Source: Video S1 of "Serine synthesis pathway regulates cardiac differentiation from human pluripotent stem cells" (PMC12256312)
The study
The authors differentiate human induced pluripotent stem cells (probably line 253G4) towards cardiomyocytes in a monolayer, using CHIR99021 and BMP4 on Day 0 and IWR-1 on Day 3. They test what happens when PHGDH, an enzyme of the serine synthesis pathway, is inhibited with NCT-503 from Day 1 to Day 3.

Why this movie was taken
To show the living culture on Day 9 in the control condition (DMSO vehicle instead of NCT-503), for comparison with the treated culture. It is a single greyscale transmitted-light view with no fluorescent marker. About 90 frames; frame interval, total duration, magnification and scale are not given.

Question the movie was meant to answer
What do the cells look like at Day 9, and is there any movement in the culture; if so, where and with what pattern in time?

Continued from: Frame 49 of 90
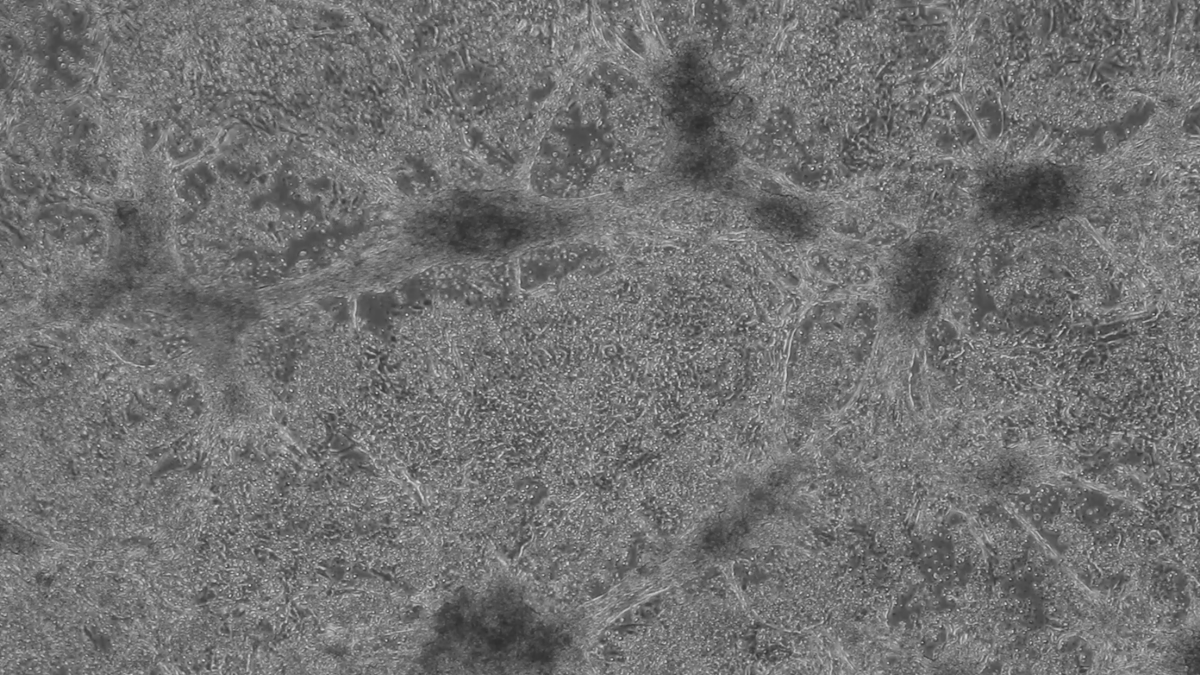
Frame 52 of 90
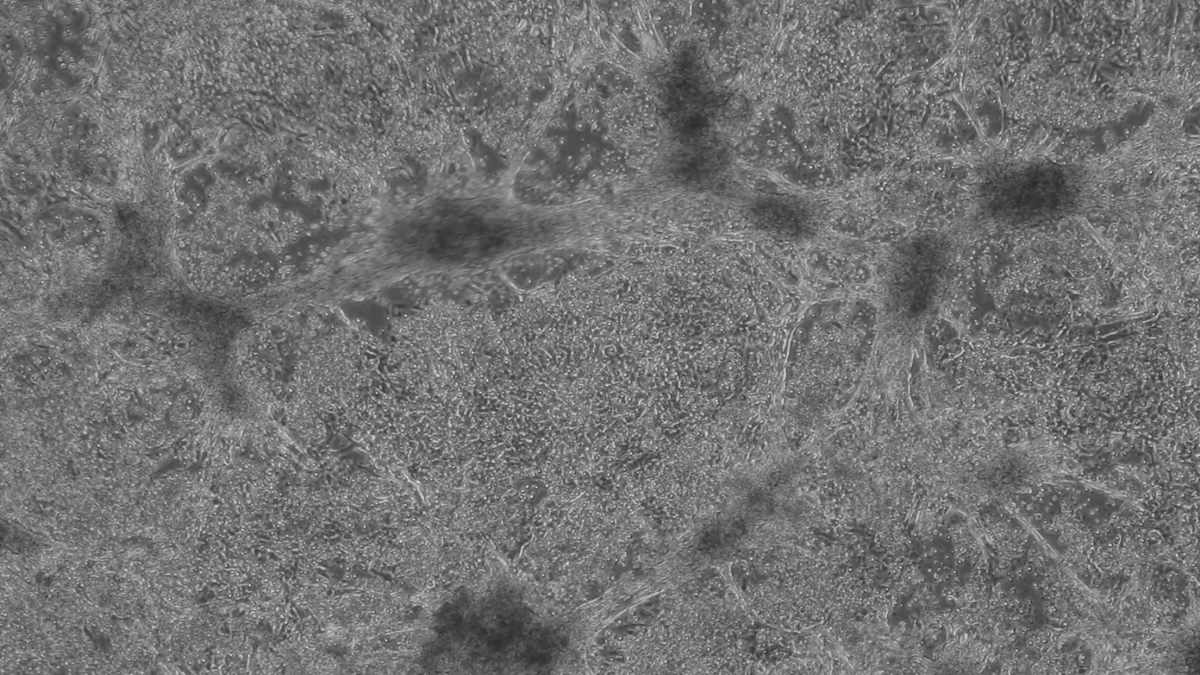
The second contraction passes from the junction into the strand, closely repeating frames 18 to 21, so the beat keeps its shape as well as its interval of about 31 frames. The junction's outer side turns at frame 50 and its near end at frame 51, and both then ease back slightly. The spindle-shaped clump travels much further toward the junction, moving in every frame and still gaining speed, so the strand that had just been stretched now shortens. The junction's lower arm becomes denser. Sarcomeres along the strand therefore probably take up the pull as the junction begins to let go, presumably triggered by calcium a few frames later.

The spindle looks smeared along its path because it is moving fast, so its apparent width says nothing about thickening.

The tethers lean toward the junction about nearly fixed feet, and a gap on the spindle's other side opens. The carpet there is thus deformed rather than visibly contracting.

The tall clump and its small neighbour follow by much less, and the branching end hardly moves. As in the first cycle, this fall-off fits drag from the contracting strand, whose own relaxation has not started.

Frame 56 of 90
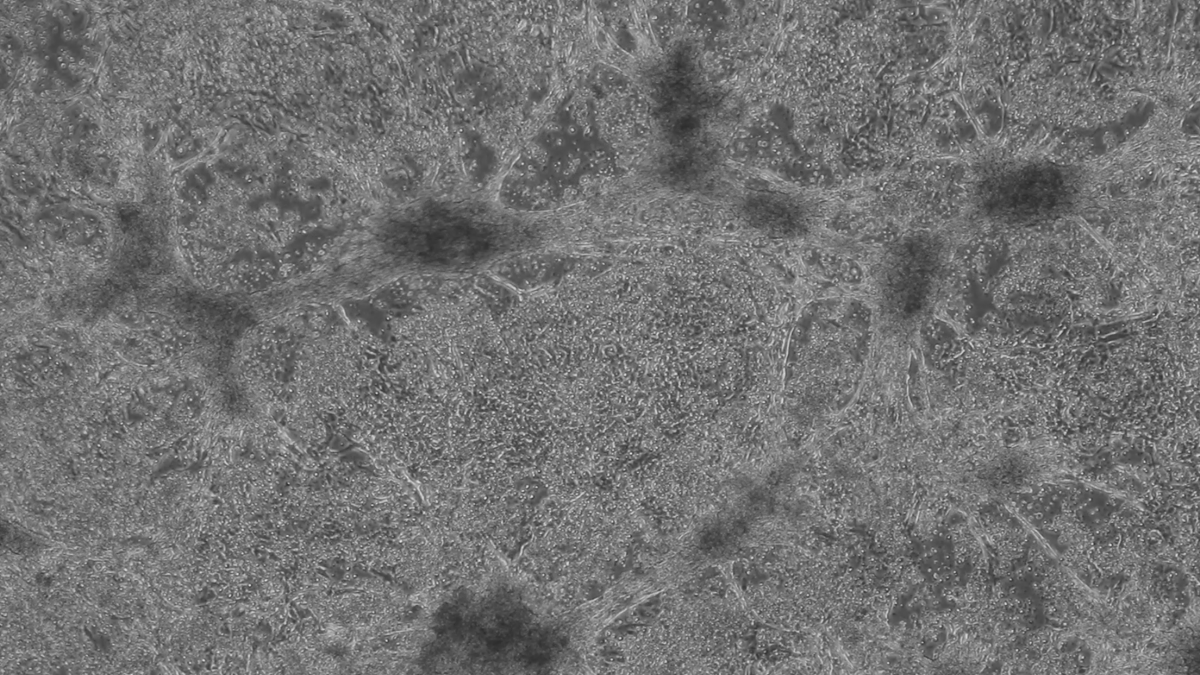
The strand's second power stroke ends, about four frames after the junction's own. The spindle-shaped clump makes its largest remaining shift toward the junction by frame 53, slows to a turn around frames 54 to 55, and has begun to move back by frame 56. Its tethers lean furthest at the turn while their feet stay fixed. The first stroke turned near frame 24, so the end of contraction also recurs after about 31 frames. The junction's near edge, which turned at frame 51, eases outward throughout, consistent with calcium removal and cross-bridge release, helped by recoil.

The tall clump, its small neighbour and the clump with fanning strands keep moving toward the spindle and outlast its stroke. In frame 56 the spindle also moves toward them, so the tissue between spindle and tall clump starts to shorten from both sides. Late drag and recoil contribute, but the same change at frames 24 to 26 opened a sharp local convergence, so contraction is probably now arriving there.

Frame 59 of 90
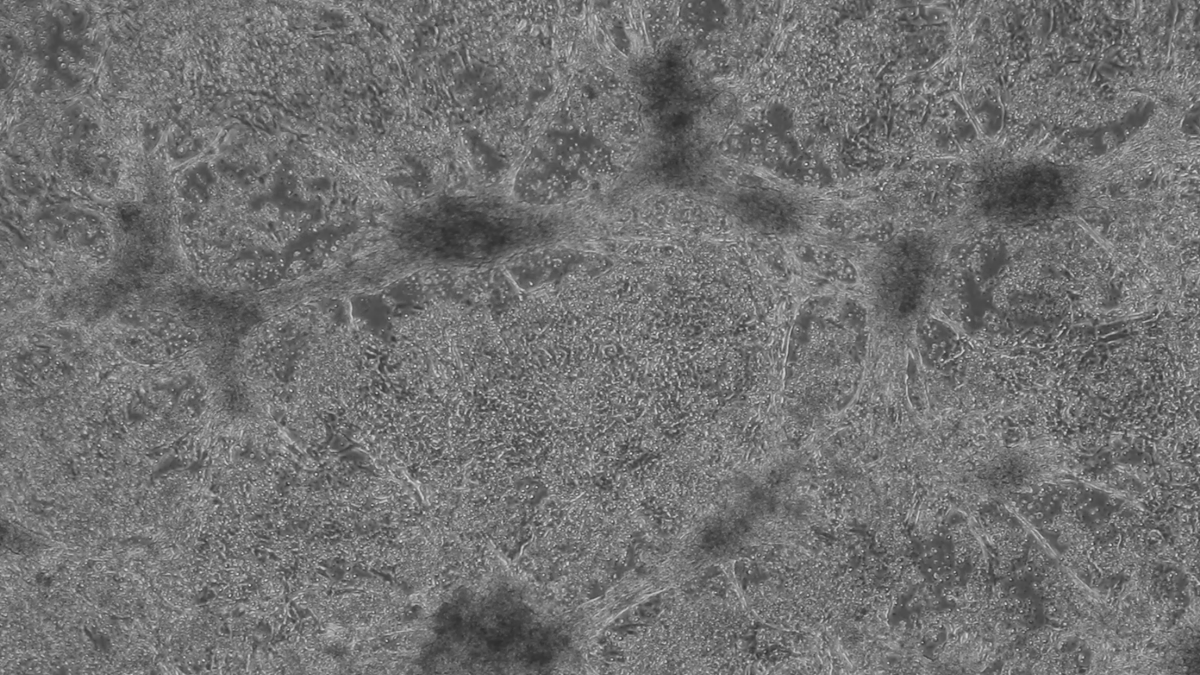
The tissue around the tall clump is probably contracting while the junction relaxes, extending the convergence that began in frame 56. The spindle-shaped clump moves steadily toward the tall clump, faster than at its turn, while the tall clump, its small neighbour and the clump with fanning strands shift a smaller distance the opposite way. The outer clump hardly moves. Recoil of the junction strand cannot explain movement from both sides, so active sarcomere shortening between spindle and tall clump is likely, although the branching-end tissue could still be dragged or recoiling.

The junction contributes too: its near edge eases outward and the strand lengthens, fitting cross-bridge release and elastic recoil. The shorter tether is already close to upright, while the longer one still leans toward the junction.

The same convergence appeared in frames 24 to 28, so this phase also recurs after about 31 frames. Its fixed place after the junction and strand strokes favours coupled regions activated in sequence, but does not prove conduction between them.

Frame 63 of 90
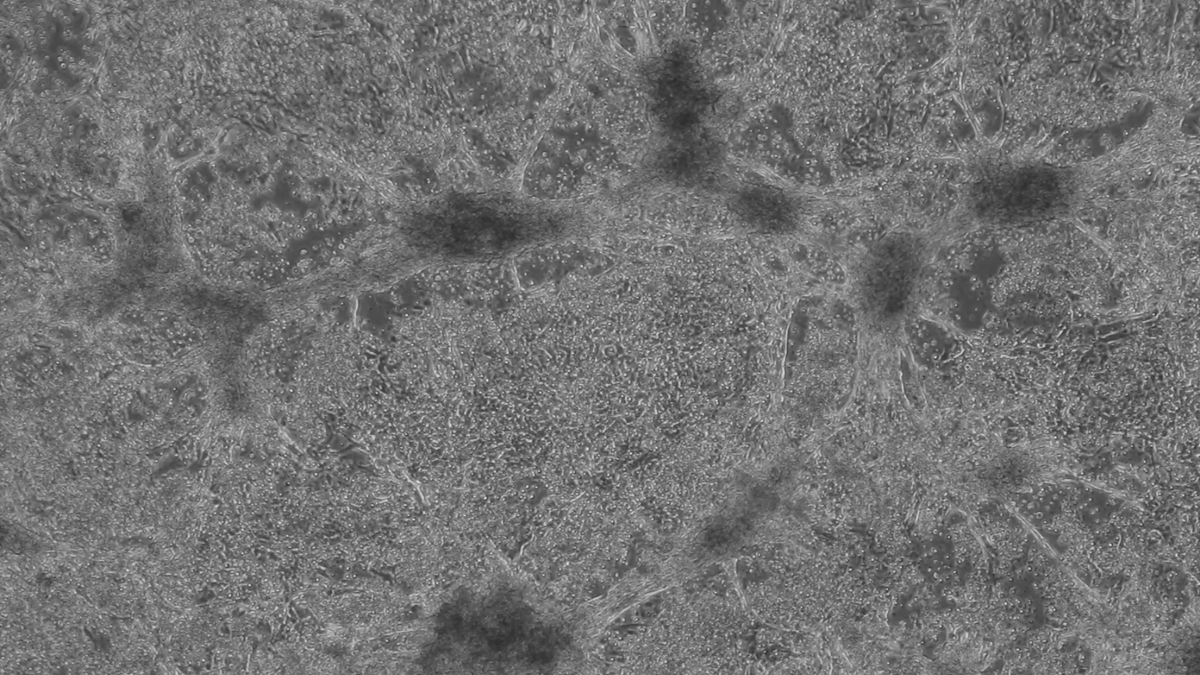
The contracting zone now shifts along the network, from between the spindle-shaped and tall clumps to around the small neighbour. The tall clump has reversed and moves toward that neighbour, while the clump with fanning strands comes in from the other side, fastest in the later frames, and the gap behind it widens. The small neighbour barely moves between them. Convergence on a nearly still centre points to active shortening there, probably by calcium-triggered sarcomeres, since recoil of the junction strand cannot pull the fanning clump inward.

The spindle still follows faster than the tall clump, so the tissue between those two keeps shortening. Its tethers swing to about upright as the junction strand lengthens.

The outer clump starts to edge inward, but the fanning clump outpaces it, so the two separate until about frame 63. The branching end's third stroke is therefore not yet established. The same order at frames 28 to 32 supports a stable sequence of regions, each shortening a few frames after its neighbour, by conduction or mechanical coupling.

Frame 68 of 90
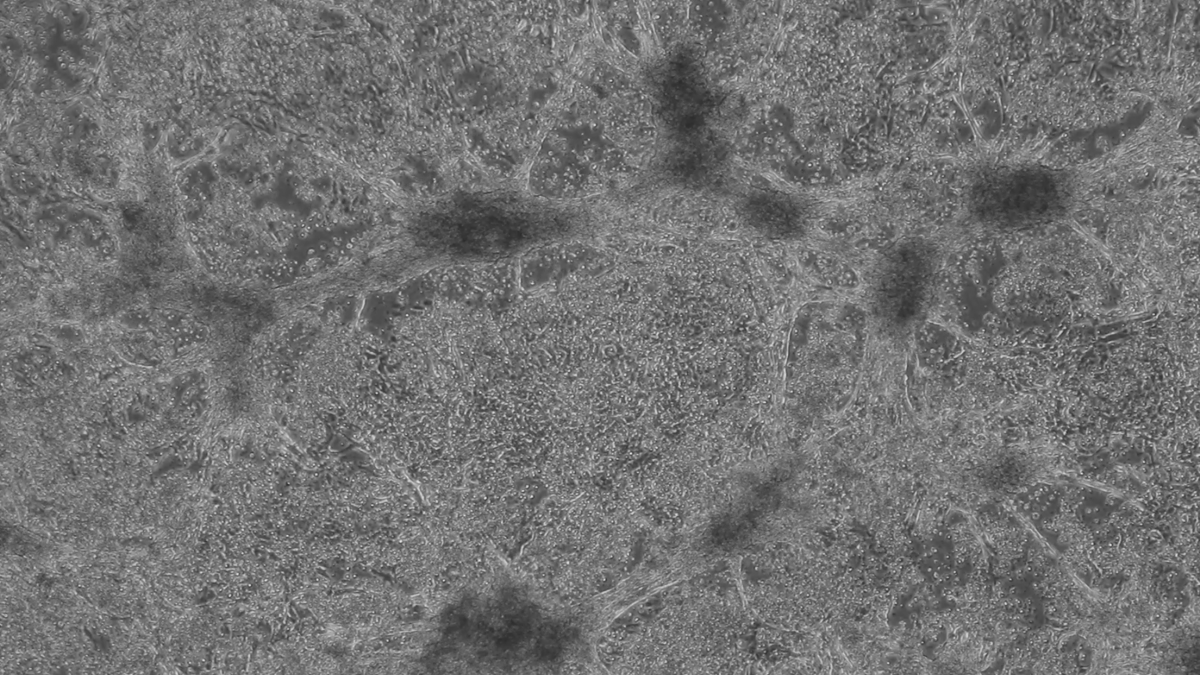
The branching end now contracts for a third time, giving the stroke that was still missing at frame 63. The clump with fanning strands stops its inward travel at frame 63, hesitates, then moves toward the outer clump, fastest between frames 64 and 66 and only gradually slower afterwards. The outer clump comes in from the other side until frame 66, the gap between them narrows, and the fanning clump's side strand is again pulled taut. Convergence from both sides fits calcium-triggered sarcomere shortening there. By frames 67 to 68 the outer clump has turned and follows the fanning clump outward, so the converging phase is already over. The same reversal of the fanning clump came at frame 32, so this end also repeats after about 31 frames.

The lower-strand clump again compacts and moves up toward the fanning clump, at about the same time and as far as the outer clump moves. Two branches therefore contract almost together, as if the wave divides at the fanning clump.

The small neighbour, tall clump and spindle-shaped clump follow toward the branching end, with the spacing between tall clump and spindle nearly constant. Local shortening there has ended, leaving traction and recoil. Three similar strokes at one end strongly support regular beating, probably by cardiomyocytes, though the motion does not show whether electrical conduction carries the wave.

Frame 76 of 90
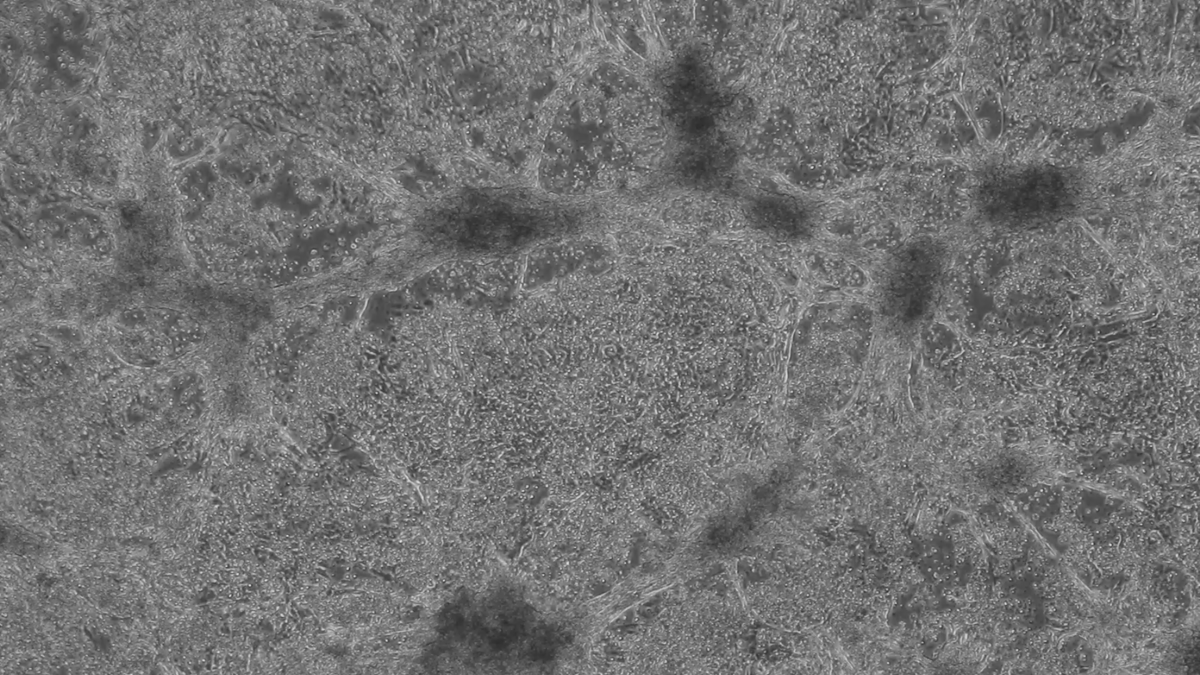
The network relaxes after the branching end's third stroke, as it did before frame 42. The outer clump and the clump with fanning strands move outward by similar amounts, so the space between them no longer narrows. Sarcomere shortening there has probably ended as calcium is cleared, while tissue beyond the outer clump pulls or recoils. The large clump at the far end of the lower strand, tugged inward at about frame 69, also slips back.

The small neighbour and tall clump follow gradually. The spindle-shaped clump keeps drifting toward the tall clump until frame 74 and then begins to return. Its longer tether leans past upright toward the tall clump, so the junction strand is being stretched until then. The tissue between spindle and tall clump shortens by only about 2% up to frame 73 and then lengthens again, leaving almost no net change. That argues against a separate active contraction there in this phase: traction from the branching end, resisted by the junction strand, could explain the motion.

The junction shows no renewed compaction, and little new shortening is visible anywhere in the second half of this interval. This quiet phase has followed each wave. A third stroke starting near frame 78 would confirm the junction's rhythm of about 31 frames.

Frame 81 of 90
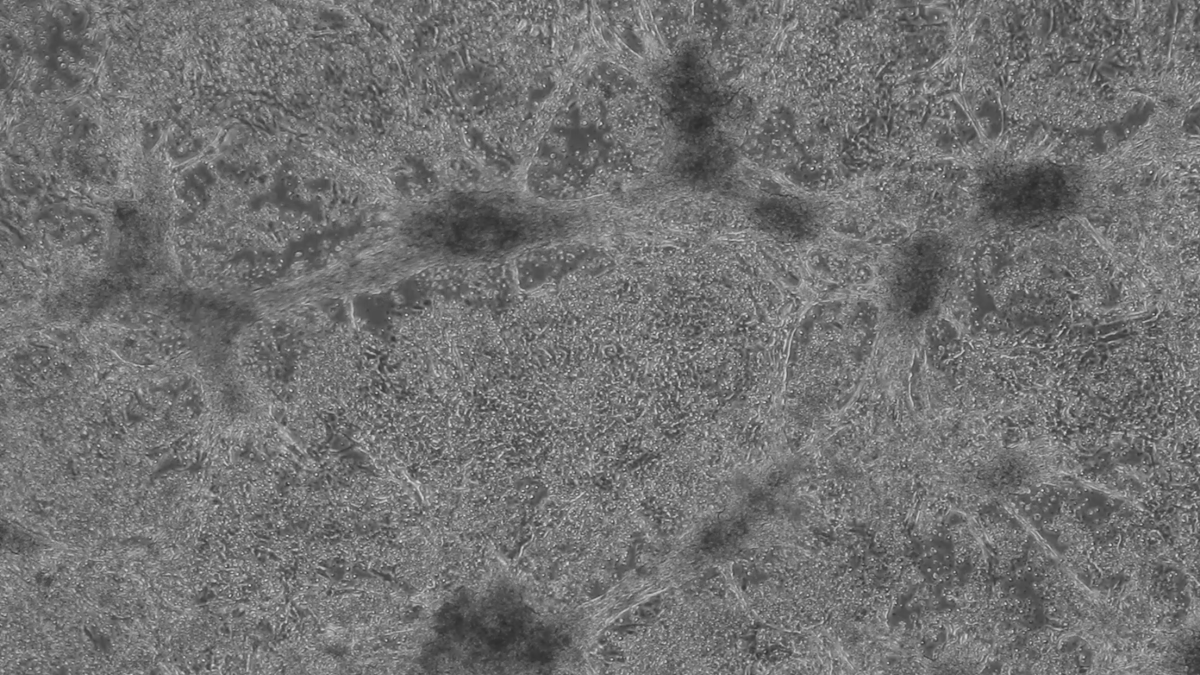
The junction fires its third stroke, starting at about frame 78, as its rhythm predicted. The spindle-shaped clump first eases slowly toward the junction, as elastic recoil would produce, then moves faster in each frame. The junction moves away from it, first on its outer side, and by frame 81 its body and lower arm are becoming denser, again favouring active shortening, presumably calcium-triggered sarcomere contraction. The strand is stretched until frame 81 and only then begins to shorten. The shorter tether passes upright and begins to lean toward the junction while its foot stays nearly fixed.

The tall clump hardly moves, so the tissue between it and the spindle lengthens. The small neighbour and the clump with fanning strands shift a short way in the opposite direction, as they did before.

Three onsets near frames 16, 47 and 78 make regular beating very likely. Each opens a sequence that passes through strand, tall clump and small neighbour to the branching end and lower strand, taking roughly 20 of the 31 frames. A stable order in neighbouring regions favours one spreading activation over independent pacemakers, although the motion cannot show where that activation starts.

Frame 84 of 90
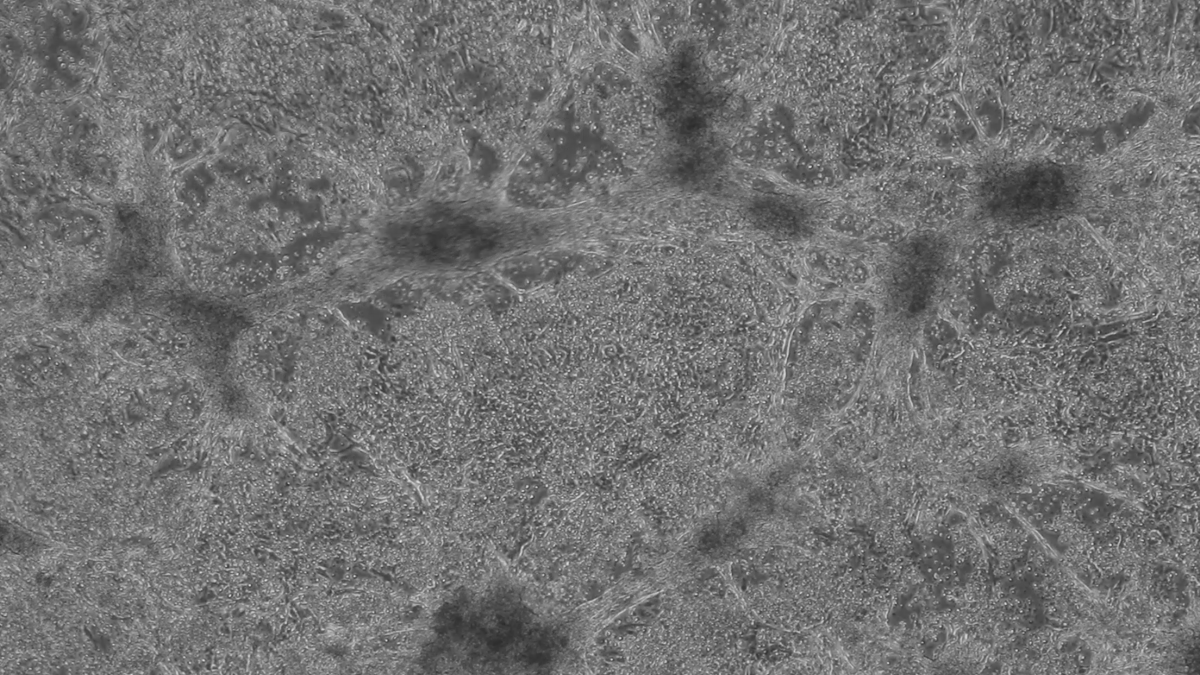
The third contraction passes from the junction into the strand, as it did at frames 21 and 52, so the stroke keeps its form as well as its interval of about 31 frames. The junction's near end reaches its furthest point at frame 82 and begins to ease back, while its lower arm stays dense. The spindle-shaped clump moves on toward the junction in every frame, with its largest steps in frames 83 and 84, and travels far further than the near end draws in. The strand between them therefore shortens, by about a tenth of its length, so the later force probably arises from sarcomeres along the strand rather than in the junction.

The spindle's tethers now lean clearly toward the junction about nearly fixed feet, and the side strand on its other flank is drawn the same way, reshaping a neighbouring gap. This again fits a carpet that is pulled rather than beating.

The tall clump and small neighbour follow by much less, so the tissue behind the spindle stretches, and the branching end hardly moves. The strand itself has not relaxed yet; earlier strokes predict that the spindle will turn around frames 85 to 86.

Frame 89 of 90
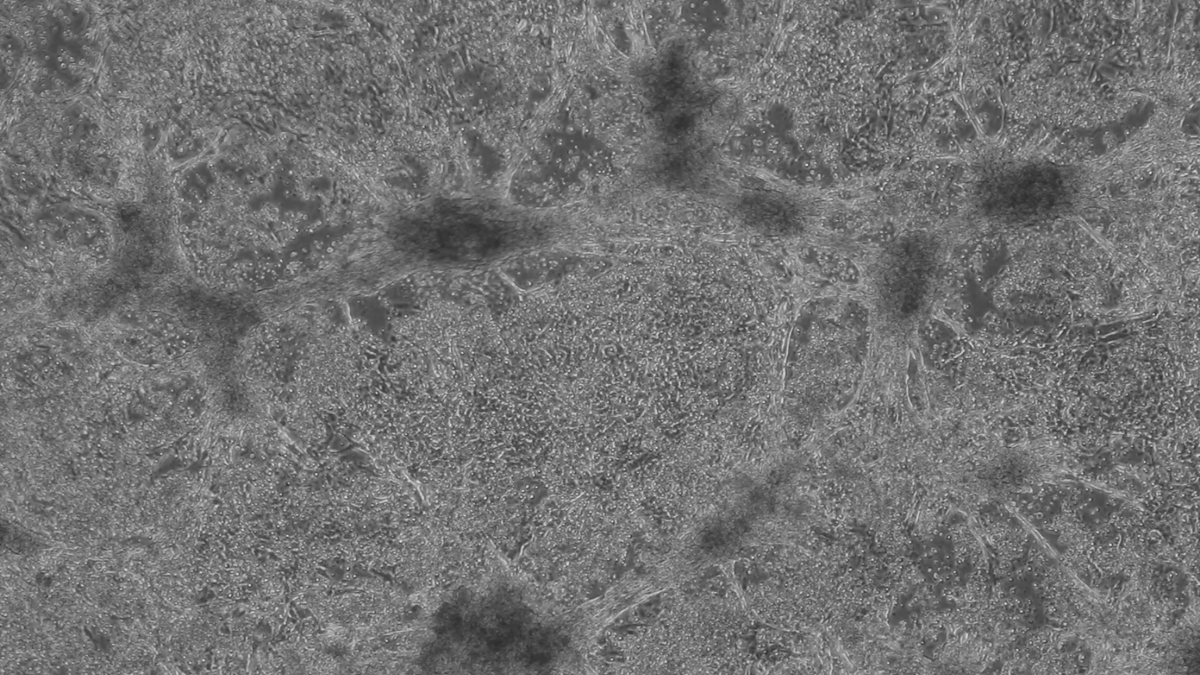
The strand's third contraction ends and shortening passes to the tissue beside the tall clump. The spindle-shaped clump reaches its furthest point near frame 86, as predicted, then returns, fastest in the last two steps. The junction, which has been relaxing since frame 82, continues to ease outward and its lower arm becomes less dense, consistent with calcium clearance, cross-bridge release and elastic recoil. The shorter tether is again near upright while the longer one still leans toward the junction.

The tall clump, small neighbour and clump with fanning strands move toward the spindle, while the outer clump shifts little. This third convergence supports active shortening between spindle and tall clump, although late drag remains possible; it also places that shortening early in the spindle's return, before the quiet phase I described at frame 76.

Turns near frames 24, 55 and 86 give a regular cycle of about 31 frames, each about four frames after the junction's near end turns. The culture therefore very probably beats as a repeated travelling contraction, but its rate in time and the electrical route of activation cannot be determined here.

